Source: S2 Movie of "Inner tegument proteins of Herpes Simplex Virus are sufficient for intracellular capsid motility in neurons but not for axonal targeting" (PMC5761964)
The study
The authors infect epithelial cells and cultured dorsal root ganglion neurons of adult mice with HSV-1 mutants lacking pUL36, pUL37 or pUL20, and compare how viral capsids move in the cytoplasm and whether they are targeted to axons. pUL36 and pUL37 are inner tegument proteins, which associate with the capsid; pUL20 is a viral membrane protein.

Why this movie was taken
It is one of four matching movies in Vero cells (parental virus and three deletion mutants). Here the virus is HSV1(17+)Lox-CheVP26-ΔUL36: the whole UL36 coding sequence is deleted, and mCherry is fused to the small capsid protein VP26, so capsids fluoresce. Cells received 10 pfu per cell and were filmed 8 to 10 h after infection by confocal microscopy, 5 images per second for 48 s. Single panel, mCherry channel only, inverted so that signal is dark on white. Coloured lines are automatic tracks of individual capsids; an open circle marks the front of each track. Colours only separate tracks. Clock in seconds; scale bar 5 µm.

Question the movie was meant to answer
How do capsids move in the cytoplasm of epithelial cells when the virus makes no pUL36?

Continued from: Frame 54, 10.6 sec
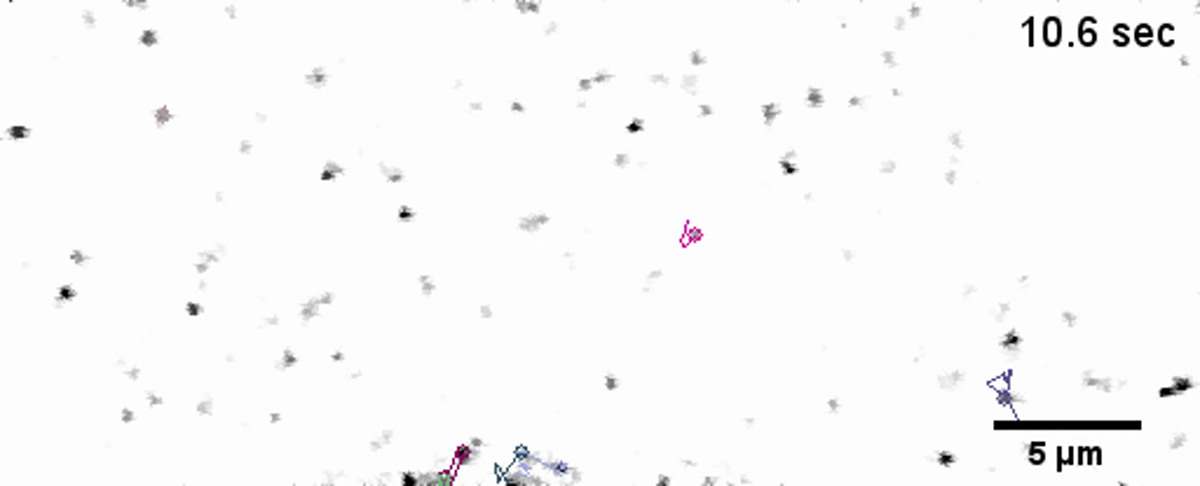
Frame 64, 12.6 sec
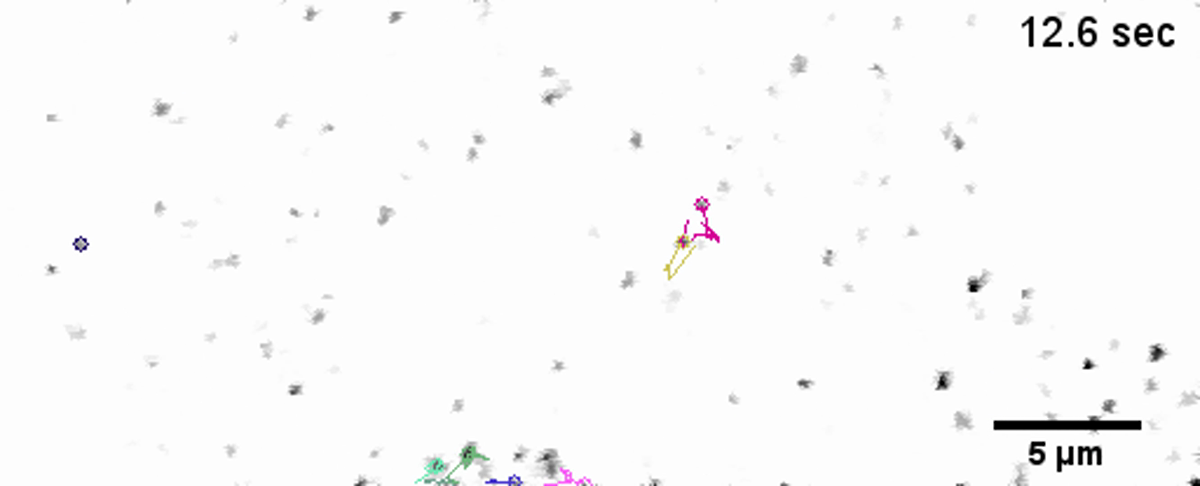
Tracked capsids alternate between pausing and jumping, without a lasting direction. The capsid toward the lower edge shuffles within about 1 µm until 11.6 s, then leaves, covering about 1.8 µm by 12.0 s. That is motor-like speed, but its VP26 signal is faint and its track has ended by 12.2 s, so a diffusive escape, or a link to another particle, is as likely.

The mid-field capsid shifts about 0.8 µm, stays within about 0.4 µm from 11.0 to 12.2 s, then moves about 1.1 µm at an angle to its first shift. A neighbour pauses over a similar period and then heads back toward its start, consistent with transient trapping and release. Both move in roughly the same direction, so a small local flow is possible. The long-tracked capsid at the upper left stays within about 0.2 µm, and its VP26 signal is still there at 12.6 s although its track has ended.

Two strong puncta near the right edge stay close together for about a second before the pair is lost. They may share a pocket or be loosely linked, but show no joint run.

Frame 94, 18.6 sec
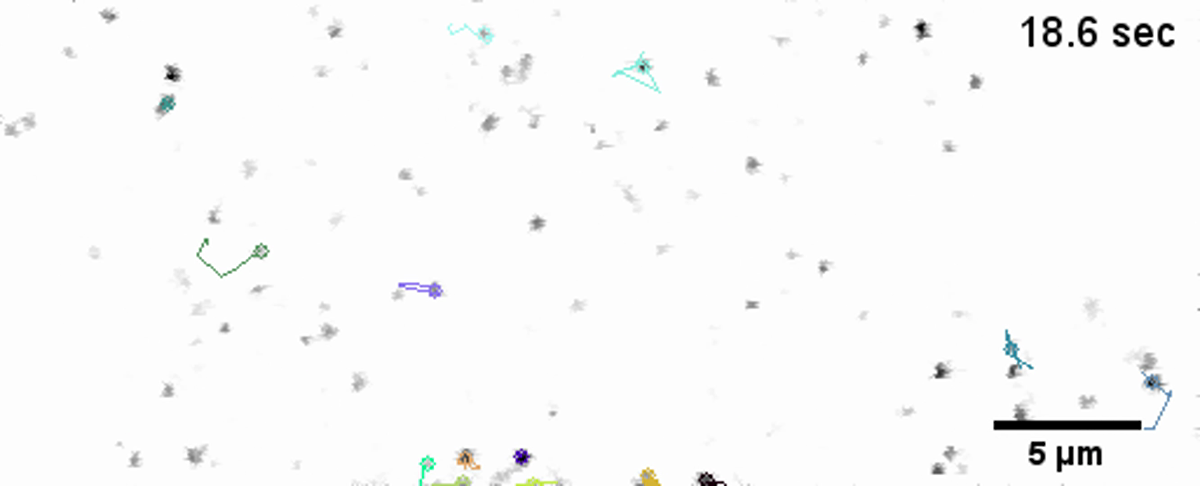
Capsids without pUL36 still explore and return rather than travel. One near the upper edge swings out about 2 µm, is back at its starting point by 14.6 s, then sets off another way; one toward the lower left goes out nearly 2 µm and ends about 0.7 µm from its start. New tracks at 18.6 s include an out-and-back path, a triangle and a sharp hook, all expected of collisions without a persistent motor.

The two mid-field capsids separate sideways by 13.6 s, which weakens my suggestion of a shared local flow.

Local restraint persists. One capsid at the upper left and two strong puncta in the lower-edge cluster stay within about 0.3 µm from 16.6 to 18.6 s while other puncta rearrange, probably tethered or trapped. Another, after shifting about 1.5 µm, holds within about half a micrometre, consistent with capture. Toward the lower right, strong VP26 signals are almost absent at 16.6 s but return by 17.6 s, probably as capsids exchange through the optical section.

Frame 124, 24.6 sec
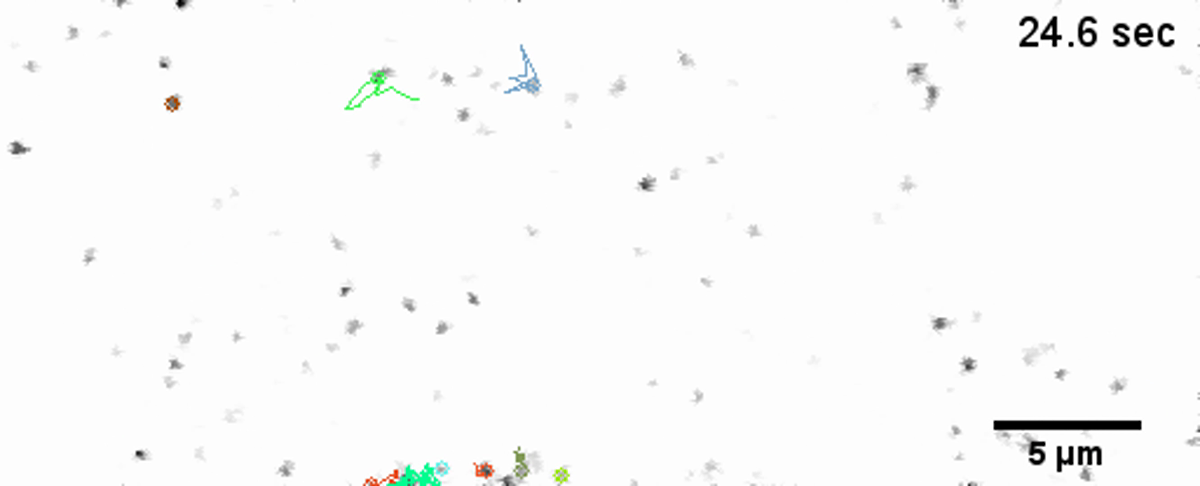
Capsids without pUL36 now show their motion most clearly as a contrast between free wandering and lasting restraint. The capsid at the upper left stays within about 0.3 µm for the full 6 s, and a VP26-bright spot above the lower-edge cluster also holds its position, although its track restarts. Both are probably tethered or trapped. Within that cluster, one long track fills a tangle under about 2 µm wide over some 5 s, suggesting a loosely caged capsid, though wrong links could contribute.

The best transport candidate, toward the lower left, advances about 1.8 µm between 20.6 and 21.6 s. That is motor-like speed, but its path zigzags and its track has ended by 22.6 s, so diffusion remains sufficient. A capsid to its right creeps about 0.9 µm in 2 s, while near the upper edge one goes out about 1.5 µm and returns and another makes a brief side excursion. Still no long, straight run is seen, consistent with poor motor attachment, pending comparison with parental virus.

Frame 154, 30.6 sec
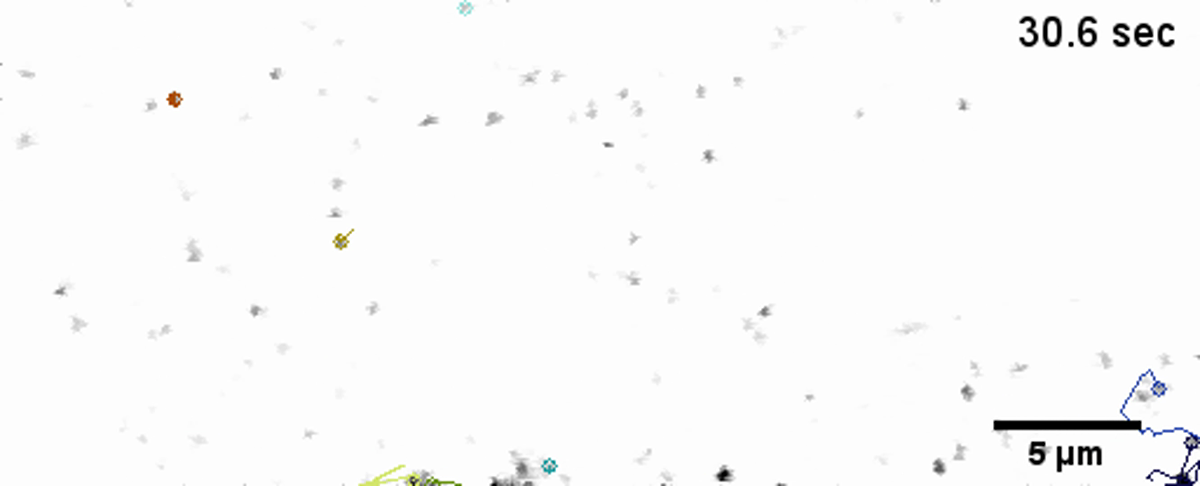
Capsids lacking pUL36 still wander, though a new track toward the lower right contains one of the better transport candidates. It begins after 28.6 s and covers about 2 µm on a fairly even course by 29.6 s, within motor speeds. It then turns sharply and doubles back within the next second, so a brief motor run is possible but diffusion among many capsids is enough. A neighbouring capsid loops for about 3 s within roughly 2.5 µm and recrosses its own path, as a diffusing particle would.

One track moves repeatedly to and fro along a single axis over about 1.6 µm. This could be a capsid confined to a narrow channel, but VP26 signals near both ends at 28.6 s make switching between particles likely. At the lower edge, a jagged path extends nearly 3 µm in about 3 s, with the same doubt.

The upper-left site still holds VP26 signal within about 0.3 µm, and has done so in every frame since the movie began, some 30 s, which strengthens tethering or tight trapping.

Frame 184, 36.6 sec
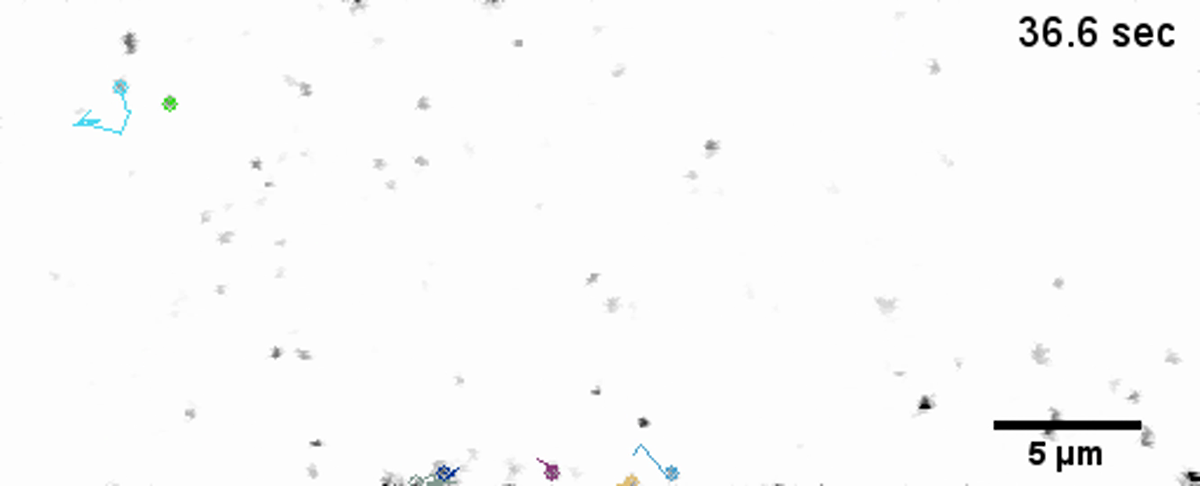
Capsids lacking pUL36 still cover ground mainly by wandering, although a mid-field capsid now offers one of the stronger transport candidates. It makes a small hook, then travels about 3.3 µm from 32.6 to 34.6 s in two legs of similar direction separated by a brief shuffle. Its mean speed, about 1.6 µm/s, suits a motor, and diffusion at the 0.2 to 0.3 µm²/s of most puncta would carry only a rare capsid this far in 2 s. A strong VP26 spot remains near its start, however, so a wrong link is possible, and the pause makes it less than a steady run. Its track has ended by 35.6 s.

Toward the lower left, a capsid advances about 2 µm and then turns nearly at right angles. The looping capsid at the lower right shuffles within about 1 µm before its track ends.

The upper-left capsid has now held its place for some 36 s, since the movie began, although its track restarts, and one beside the lower-edge cluster stays within about 0.3 µm all interval. Stable tethering or tight trapping probably holds both.

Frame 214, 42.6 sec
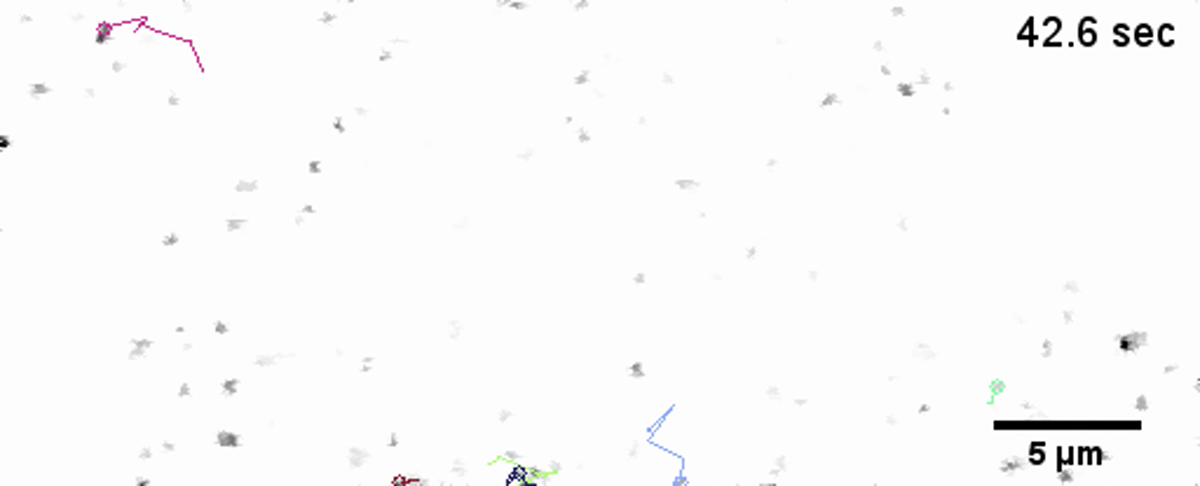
Capsids lacking pUL36 still mix wandering with temporary holding, but this interval contains their longest excursions. One toward the upper left of mid-field ends about 5 µm from its start within roughly 2.2 s. Its path zigzags, several apparent 0.2 s steps exceed 1 µm, too fast for an ordinary motor, and there is often little VP26 signal under its front. Most puncta diffuse far too slowly to make such steps, so links between different capsids explain it best.

A lower-right capsid shuffles within about 1 µm until 40.6 s, then curves away, ending 2.6 µm off by 41.6 s. Near the upper edge another covers nearly 3 µm in 0.8 s and then steps back. Both have motor-like speeds, but other VP26 spots lie along or at the end of these paths, and neither is a long straight run.

The upper-left capsid appears to shift about 1.5 µm at 40.6 s, but a VP26 spot stays at its old place afterwards, so the track passed to another particle. The signal there drops out only briefly, at 38.6 s. One tethered capsid that dims is the simplest reading, although exchange of capsids at one holding site is not excluded.

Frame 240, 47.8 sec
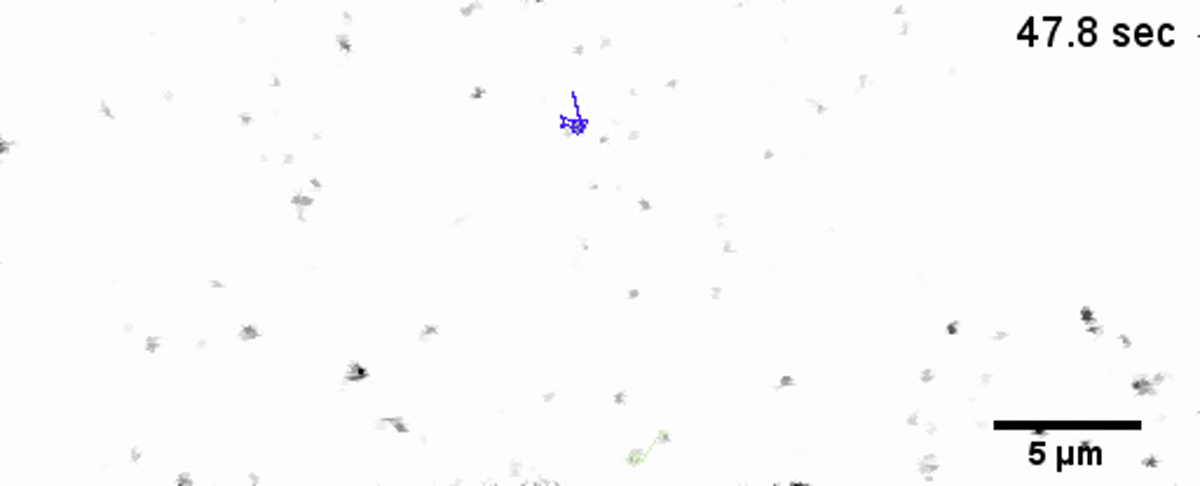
Capsids without pUL36 end the movie as they began, wandering freely between temporary holds. The capsid near the upper edge that had covered about 3 µm now shuffles in a knot, then moves on, ending nearly 5 µm from its start by 43.4 s. Its overall course suits a motor better than most and is too long for diffusion at the usual rate here, but the irregular steps and quick track loss make wrong links likely.

Others lose direction: one at the lower left circles about 2 µm and is back near its start by 45.2 s. Another loops within about 1 µm near the upper edge, then shifts about 2 µm. A faint lower capsid seems still from 44.4 to 46.0 s, then hops about 1 µm by 47.0 s. VP26 signal lies at both positions at 47.8 s, so two capsids may be involved. The upper-left site keeps a faint, intermittent spot to the end.

Over 48 s I see no unambiguous sustained run. Parental capsids filmed the same way do make straight runs of 5 to 8 µm, so such runs would have been visible here, and their absence is consistent with pUL36 being needed for effective motor transport.

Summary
In normal infection, capsids that have left the nucleus use inner tegument, anchored by pUL36, to engage microtubule motors and be enveloped. Here, capsids without pUL36 still assemble and are probably in the cytosol: separate mCherry-VP26 puncta are scattered across the field at 0.0 s. After each 0.2 s step fewer than half are found again nearby; the recovered shifts are mostly under 0.75 µm and fit diffusion at about 0.2 to 0.3 µm²/s, while the rest leave focus or move farther. Tracked capsids alternate between wandering and holding. An arc reverses by 4.2 s, a straight stretch at 5.0 s reverses by 5.8 s, and a 2 µm course at 29.6 s doubles back. The longest excursions, about 5 µm ending at 41 and 43 s, have irregular steps or doubtful links. Other capsids are restrained: an upper-left site keeps its signal within about 0.3 µm for nearly the whole movie, and capsids in the lower-edge cluster shuffle locally. Total VP26 signal falls by about two thirds and visible puncta by about half, probably through bleaching or focus; the cluster fades in proportion. The mixture of free motion and temporary restraint persists throughout.

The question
Without pUL36, capsids mostly move randomly, interrupted by local holding. I saw no unambiguous long, straight run in 48 s: the few straight stretches of 2.5 µm or more last no longer than 1 s, and successive tracked steps tend to reverse. Reversals at 1.2, 5.8, 9.8 and 30.6 s, and out-and-back tracks at 24.6 s, show this best. The strongest exceptions, at 34.6 s and 41–43 s, have motor-like mean speeds but doubtful links, so rare short runs are not excluded.

The matching movies support pUL36 as the cause. Parental capsids make smooth runs of 5 to 8 µm over 1.4 to 2.8 s, and capsids lacking only the membrane protein pUL20 make runs of 3 to 5 µm, so such runs are visible under these conditions. Capsids without pUL37 also appear to wander, so loss of pUL37 recruitment could contribute. In other work, pseudorabies virus capsids lacking pUL36 likewise move randomly, while parental ones travel processively along microtubules (PMC8402756). Limits remain: one field is shown per virus, and the tracker favours slow capsids.

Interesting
1. *Fast-looking but hindered diffusion.* Single tracks suggest steps over 1 µm in 0.2 s, but the whole population fits a rate some twentyfold below that in water for a 125 nm particle. Neighbours are about 1.5 µm apart, so many long steps are probably wrong links, though a faster minority that leaves focus cannot be excluded. Moderately sure of the rate. Vesicular stomatitis virus nucleocapsids also hop between traps (PMC7326962). Test with faster volumetric imaging and inert particles of similar size.

2. *A long-lived holding site at the upper left.* Capsid signal lies there in every frame until 38.4 s and faintly, with brief gaps, to the end, although tracks are interrupted and one jumps away at 40.6 s, leaving a spot behind. It could be one tethered capsid or a site that captures several. Sure of the restraint, not of identity. A second site near the upper edge is occupied intermittently. Test by photobleaching the spot and by imaging membranes and cytoskeleton alongside.

3. *A loose capsid cluster at the lower edge.* Mobile capsids within it suggest caging or weak association rather than a solid aggregate. Its fading matches that of the whole field, so it is no evidence of dispersal. Low confidence. Test with volumetric imaging and correlative electron microscopy.

